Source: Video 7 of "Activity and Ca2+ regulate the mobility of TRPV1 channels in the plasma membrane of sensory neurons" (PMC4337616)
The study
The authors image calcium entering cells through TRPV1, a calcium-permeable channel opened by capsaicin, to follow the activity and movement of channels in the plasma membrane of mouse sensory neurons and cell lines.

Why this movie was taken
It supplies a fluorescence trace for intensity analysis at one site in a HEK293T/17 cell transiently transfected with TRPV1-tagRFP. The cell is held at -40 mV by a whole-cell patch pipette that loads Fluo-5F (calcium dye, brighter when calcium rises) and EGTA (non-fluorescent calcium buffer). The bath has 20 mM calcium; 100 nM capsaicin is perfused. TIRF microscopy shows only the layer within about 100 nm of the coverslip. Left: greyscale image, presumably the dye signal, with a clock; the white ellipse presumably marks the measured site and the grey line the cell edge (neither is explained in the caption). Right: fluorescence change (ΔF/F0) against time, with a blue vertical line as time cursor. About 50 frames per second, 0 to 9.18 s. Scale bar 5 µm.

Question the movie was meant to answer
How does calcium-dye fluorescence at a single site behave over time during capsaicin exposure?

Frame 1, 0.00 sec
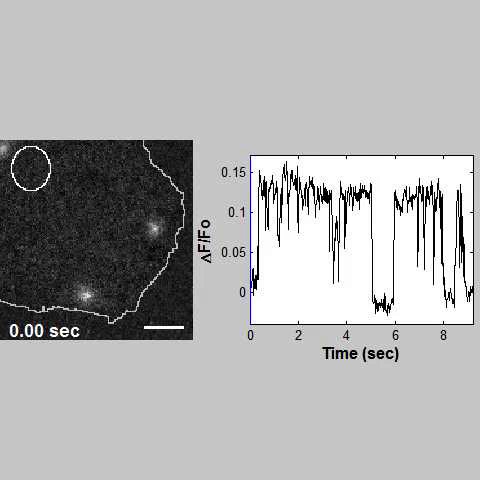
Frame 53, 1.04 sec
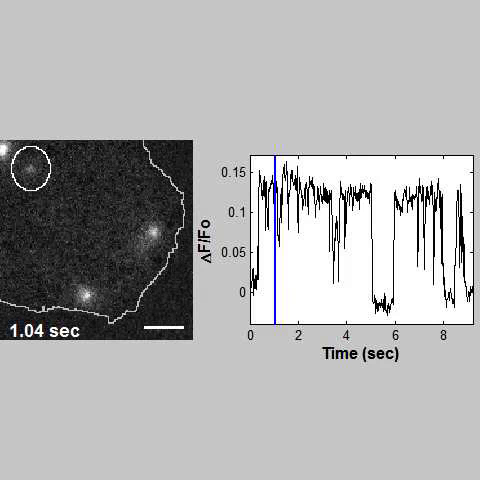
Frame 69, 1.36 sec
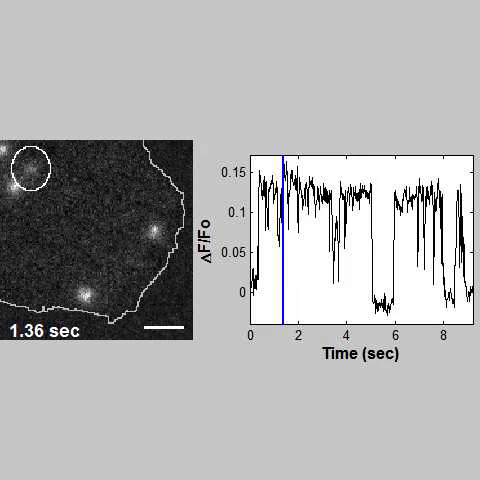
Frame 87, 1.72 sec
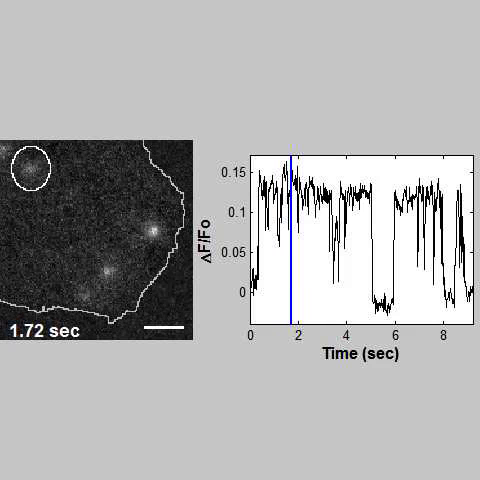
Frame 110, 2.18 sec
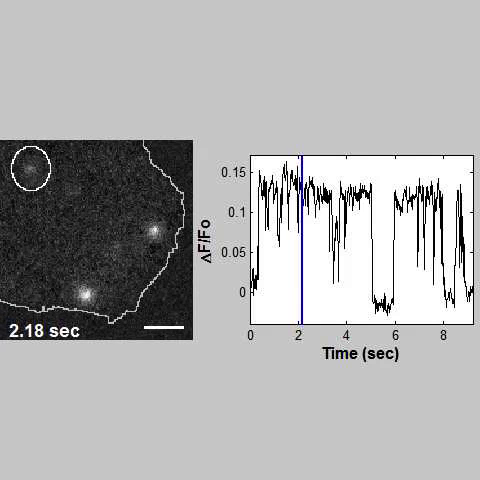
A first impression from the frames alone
The neighbour reopens about 0.8 µm from its early position, so it may have moved while closed or be two sites. Seen: in frames at 0.00, 0.78, 1.04 and 2.40 s the neighbour sits at one height along the image boundary. After its long silence, at 5.76-6.54 s, it sits roughly 5 source pixels (about 0.8 µm by eye) closer to the ellipse's mid-height. Around 7.60 s it looks partly shifted back. The measured, side-margin and lower-edge spots show no matching displacement, so stage drift is unlikely. My notes treated this as one stationary source; that now looks wrong. Inference: either a channel or cluster diffused while closed (0.8 µm in about 2.5 s is plausible for a membrane protein), or two separate sites lie within a micrometre. The study is about channel mobility, so the distinction matters.

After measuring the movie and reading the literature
Two nearby calcium sources, not clearly one mover
In one cell, a bright calcium spot seems to go dark and reopen about a micrometre away, but later light comes from near both places at once, so two neighbouring sources explain it better than one moving channel, and it is untested whether either source is TRPV1.

The first reader saw a bright calcium spot at the left boundary, beside the measured TRPV1 site, return in a different place after a quiet spell. This is correct, for one spot in one cell. Fits place it at x 1.8, y 148.8 early and about x -4.6, y 154.7 later: 0.74 µm vertically and about 1.1 µm in all, the late x being extrapolated beyond the picture. The side spot is steady across the gap, so the cell did not shift. References are imperfect: the lower spot makes its own 0.33 µm excursion near 8 s.

The reader offered movement while closed, or two sites. The decisive test would be the red channel label tracked together with calcium; it is not supplied. Several image tests proved useless on checking: a two-source model fits better even when only one source is lit, and a single displaced source can mimic joint brightness. One test does discriminate. After the second source's footprint is removed, extra light sits within about 2.3 px of the first position in 4 of 6 late windows; the other two are too weak to place. Mixtures of both sources injected into dark frames give nearly the same position, and none of 18 simulated single sources gives that spot beside a dominant second source. With strict thresholds both are lit in 9 of 10 frames near 7.6 s and 15 of 40 at 8.4-9.2 s, but only 2 of 30 in between. I therefore favour two sources at about 75%. One source moving and another later waking near the old place remains possible.

What the sources are is untested. They spend 42-43% of frames at intermediate brightness, against 7-15% for three other spots in this movie, unlike the two-level behaviour the paper takes as one TRPV1 channel. The paper excludes spiky events independent of TRPV1 in HEK cells, a possible match, although it calls them very brief and these bouts last seconds. A channel group or motion in depth would also fit.

The passages and figures read do not report the neighbour; only the circled spot is used. The nearest opened paper maps many fixed calcium sources in HEK cells by centroid. Repetition is untested: my search of other movies failed its positive control, finding 0 of 48 injected jumps of 0.75 µm or more.

Conclusion: a real shift with a probably ordinary cause, and a caution that a reappearing spot is not by itself evidence of channel movement.

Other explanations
1. One channel or cluster moved while dark. For: 1.1 µm in about 2 s fits the paper's D of 0.01-0.5 µm²/s, and the paper shows a channel gating as it moves. Against: light near both places late. Variant: one source moved and a different one later lit near the old place; not excluded. Together about 20%.
2. One broad or drifting source late. For: a single fit lands at y 151.6-152.4 with 1.5-1.6 times the width. Against: 0 of 18 simulations match, though widths above 1.5 were not simulated. About 4%.
3. Stage drift, focus or edge cropping. Against: side spot steady to about 0.5 px across the gap; cropping can distort x but not make the y step. About 1%.
Separate question, what A and B are: about 55% TRPV1-independent events or other non-single-TRPV1 sources, the rest TRPV1 groups or single channels. Frames at intermediate brightness: A 67 of 160 (42%), B 86 of 201 (43%), against ellipse 15%, side 7%, lower spot 10% of 460. Against: the paper calls TRPV1-independent events very brief, whereas A and B last 1-3 s. Edge cropping and motion in depth could also grade brightness. No blocker or untransfected movie is available.

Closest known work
PMC5702060 (opened, passages) is nearest: TIRF of HEK293 shows many immobile calcium-release sites, told apart by centroid, merging those within 0.96 µm. Same: separate fixed sources about a micrometre apart. Differs: IP3-evoked release, not capsaicin with a patch pipette.
PMC4337616 (opened; source): moving and immobile TRPV1 sparklets, and excluded TRPV1-independent events. Differs: does not describe this pair.
PMC8395219 (opened, passages): TRPV1 in HEK has states from 0.008 to 0.30 µm²/s and is immobilised by capsaicin; bears on rival 1.
PMC3974850 (not opened; abstract only): L-type sparklets.
Left as new: only this one pair in this movie.

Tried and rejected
First crop missed the spot (corrected). NMF gave A, B and a mixed background; not used. Dropped as non-diagnostic: 3-se frame counts, rms gain, fixed-model error comparison, A coefficient alone. A-B frame correlations were not significant in any window. Other-movie step search dropped after its positive control failed. Fits in the dark gap not used. No repeated frames.

